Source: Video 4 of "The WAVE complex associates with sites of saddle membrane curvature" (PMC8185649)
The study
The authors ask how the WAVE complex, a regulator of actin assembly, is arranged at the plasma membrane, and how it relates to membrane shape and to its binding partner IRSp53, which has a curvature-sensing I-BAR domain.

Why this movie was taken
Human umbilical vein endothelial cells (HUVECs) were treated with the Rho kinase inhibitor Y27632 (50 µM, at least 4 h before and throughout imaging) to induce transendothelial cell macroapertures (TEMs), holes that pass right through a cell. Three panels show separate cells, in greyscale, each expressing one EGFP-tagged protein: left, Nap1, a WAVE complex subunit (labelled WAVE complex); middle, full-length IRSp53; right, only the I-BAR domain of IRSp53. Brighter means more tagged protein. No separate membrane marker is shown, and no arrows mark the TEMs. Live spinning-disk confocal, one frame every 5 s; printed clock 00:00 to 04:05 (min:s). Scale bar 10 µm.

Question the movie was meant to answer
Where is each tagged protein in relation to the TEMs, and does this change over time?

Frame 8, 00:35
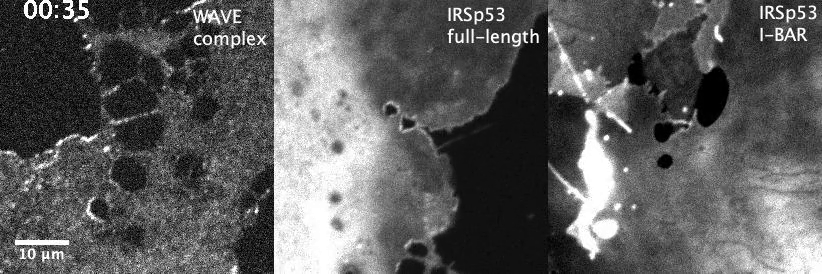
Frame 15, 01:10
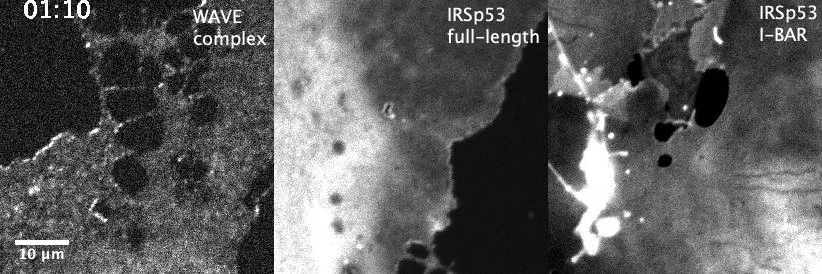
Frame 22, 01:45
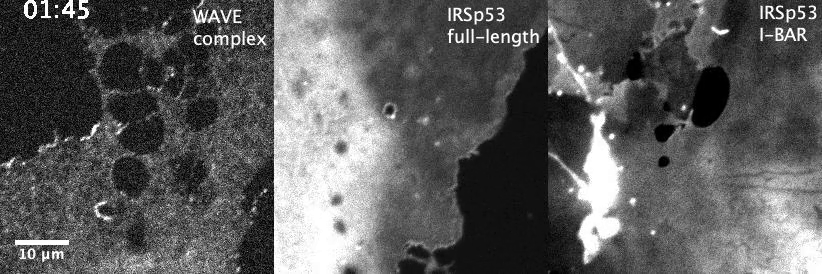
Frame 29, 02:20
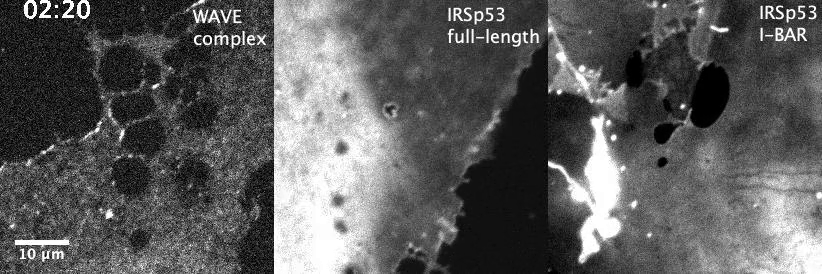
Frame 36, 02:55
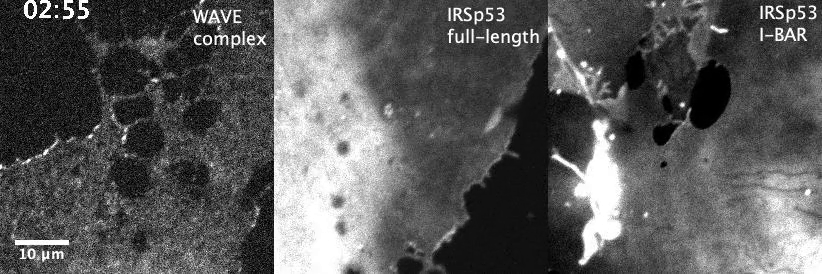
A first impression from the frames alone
An almost-closed IRSp53-rimmed opening reverses, reopens as a ring, then seals; reopening follows closure of its neighbour. Frames: the opening narrows to an unresolved slit around 01:00-01:05, reopens as a rounder IRSp53-lined hole by 01:35-01:45, holds, then loses its gap by about 02:35-02:55. The neighbour seals at about 00:55-01:00, just before the reopening. Inference: closure is not committed even at the resolution limit, and sealing of one opening may redistribute tension onto the next. IRSp53 on the rim during reopening means that it reports a rim or its curvature, not closure alone. One event cannot separate coupling from coincidence.

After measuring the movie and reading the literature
Nearly closed cell hole widens again, then seals
In one blood-vessel cell, one small hole pinched down to a narrow slit, widened again to about 1 square micrometre, and then closed about a minute later; why it reversed is not known.

First, what is missing: the movie has no membrane, actin or tension channel, so the cause of this event cannot be tested. What can be counted is one reversal, in one opening of one cell.

Endothelial cells treated with a Rho kinase inhibitor form holes that they later close. In the cell expressing full-length IRSp53, two small holes lie in line with a notch between two lobes of the edge, so whether they are true through-cell tunnels is uncertain. The dark area of the upper hole falls from 47 px to none at frames 11-16, recovers to 31 px (about 1.1 µm²) at frame 24, and vanishes again from frame 32. This holds at four thresholds. Rim spacing goes from 12.5 to 4.6 px and back to 10.8 px. Reference spots keep their contrast. The isolated I-BAR hole, the only other hole followed cleanly to closure, shows no such rebound.

The hole probably never sealed at its narrowest. An empty slit fits frames 13 and 14 better than a filled one, and the same test does pick the filled form at the final closure. But the margin is small in the tilted profile (6.8 against 7.2 at frame 14), and the spacing is near the resolution limit. A thin bridge is not excluded.

The proposed cause, sealing of the neighbour, gains little support. Widening did begin 15-20 s after the neighbour became a solid bar. Yet across four sealings in the three cells, only this one was followed by a step widening next door. The two holes also shrank together, and the upper one had widened slightly at frames 6-7 while the neighbour was open. In favour of some exchange, neighbours in the other two cells grew slowly while smaller holes shrank. A local pause in protrusion, with rounding under tension and later one-sided protrusion, is simpler, but it is inference.

IRSp53 is seen on the rim during shrinkage and widening alike, so in this hole its presence does not mark closing alone. Two fits (frames 26 and 28) gave a weak or absent rim on one side, although the images show a ring.

The source paper shows the event in Video 4 without describing it in the passages read; its TEM plots concern closure, and the IRSp53 data have no time axis. The nearest paper opened, PMC10959525, describes opening and closing cycles and interaction between holes. Left as new is a single spontaneous reversal from a near-closed slit, an expected outcome of competing protrusion and tension.

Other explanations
1. Sealing of the neighbour shifts tension onto this hole. TEST: does a neighbour step up in area after a sealing? 1 of 4: yes for this pair; no for the WAVE small hole (sealed f6; neighbour 693, 670, 671, 676, 704 px at f5-f9), the WAVE lower hole (lost about f25-f30; neighbour 855, 820, 817, 844, 857 at f25-f29) or the I-BAR isolated hole (lost f46; neighbour 307 to 298 by f50). AGAINST too: both openings of this pair shrank together to within one frame, and the upper had widened at f6-f7 while the neighbour was open. FOR: timing (15-20 s); and in the WAVE and I-BAR cells neighbours grew slowly while smaller holes shrank (626 to about 860 px by f31; 205 to about 307 by f43), which allows slow exchange; PMC10959525 states that neighbouring TEMs feel each other's relaxation. Likelihood about 0.15.

2. Sealed, then a new hole at the same site. FOR: no thresholded dark area f11-f16; small tilted-fit margin. AGAINST: two rims with a dark line between, empty-gap fit better in both profiles. About 0.12.

3. Focus, drift or a covering structure. AGAINST: reference spots keep contrast, rim spacing more than doubles. FOR: spots shift up to about 3 px; no z-stack. About 0.03. The remaining 0.05 is for causes not considered.

4. A label question, not an alternative cause: edge notch remnant or intercellular gap rather than a TEM. FOR: it lies in line with the notch between two lobes at f1. Cannot be settled without a membrane marker.

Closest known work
Nearest: PMC10959525 (passages opened). HUVEC videos of cycles of TEM opening and closure after RhoA inhibition, and a model in which simultaneous TEMs feel each other's relaxation. Same: tension-ruled hole size, interaction between holes expected. Differs: LifeAct, toxin, 15 s or slower in those videos; no mid-closure reversal in the passages read.

PMC5490010 (passages opened): TEMs close by lamellipodia-like waves; laser cutting of the rim makes stable TEMs widen. Differs: forced, from large stable holes.

PMC4320108 (passages opened): thrombin gap between HUVECs opens and is filled by lamellipodia. Differs: intercellular, no reversal in the passages read.

PMC7815704 (keyword passages): nothing on TEM reversal found. PMC3639391 could not be read. Maddugoda 2011 and Boyer 2006 were not opened.

Left as new: one spontaneous reversal from a near-closed slit, with IRSp53 on the rim.

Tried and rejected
Hand-over of tension as the main cause: 3 of 4 sealings showed no step widening. Fusion at f13-f14: disfavoured, not excluded (the earlier free-floor fit, a check, gave floors of 0-62 and could not decide). Focus, drift, saturation, repeated frames and threshold choice. WAVE lower hole as a reversal control: too noisy after f23; I-BAR interface gap has broken edges. Literature searches gave no direct match.

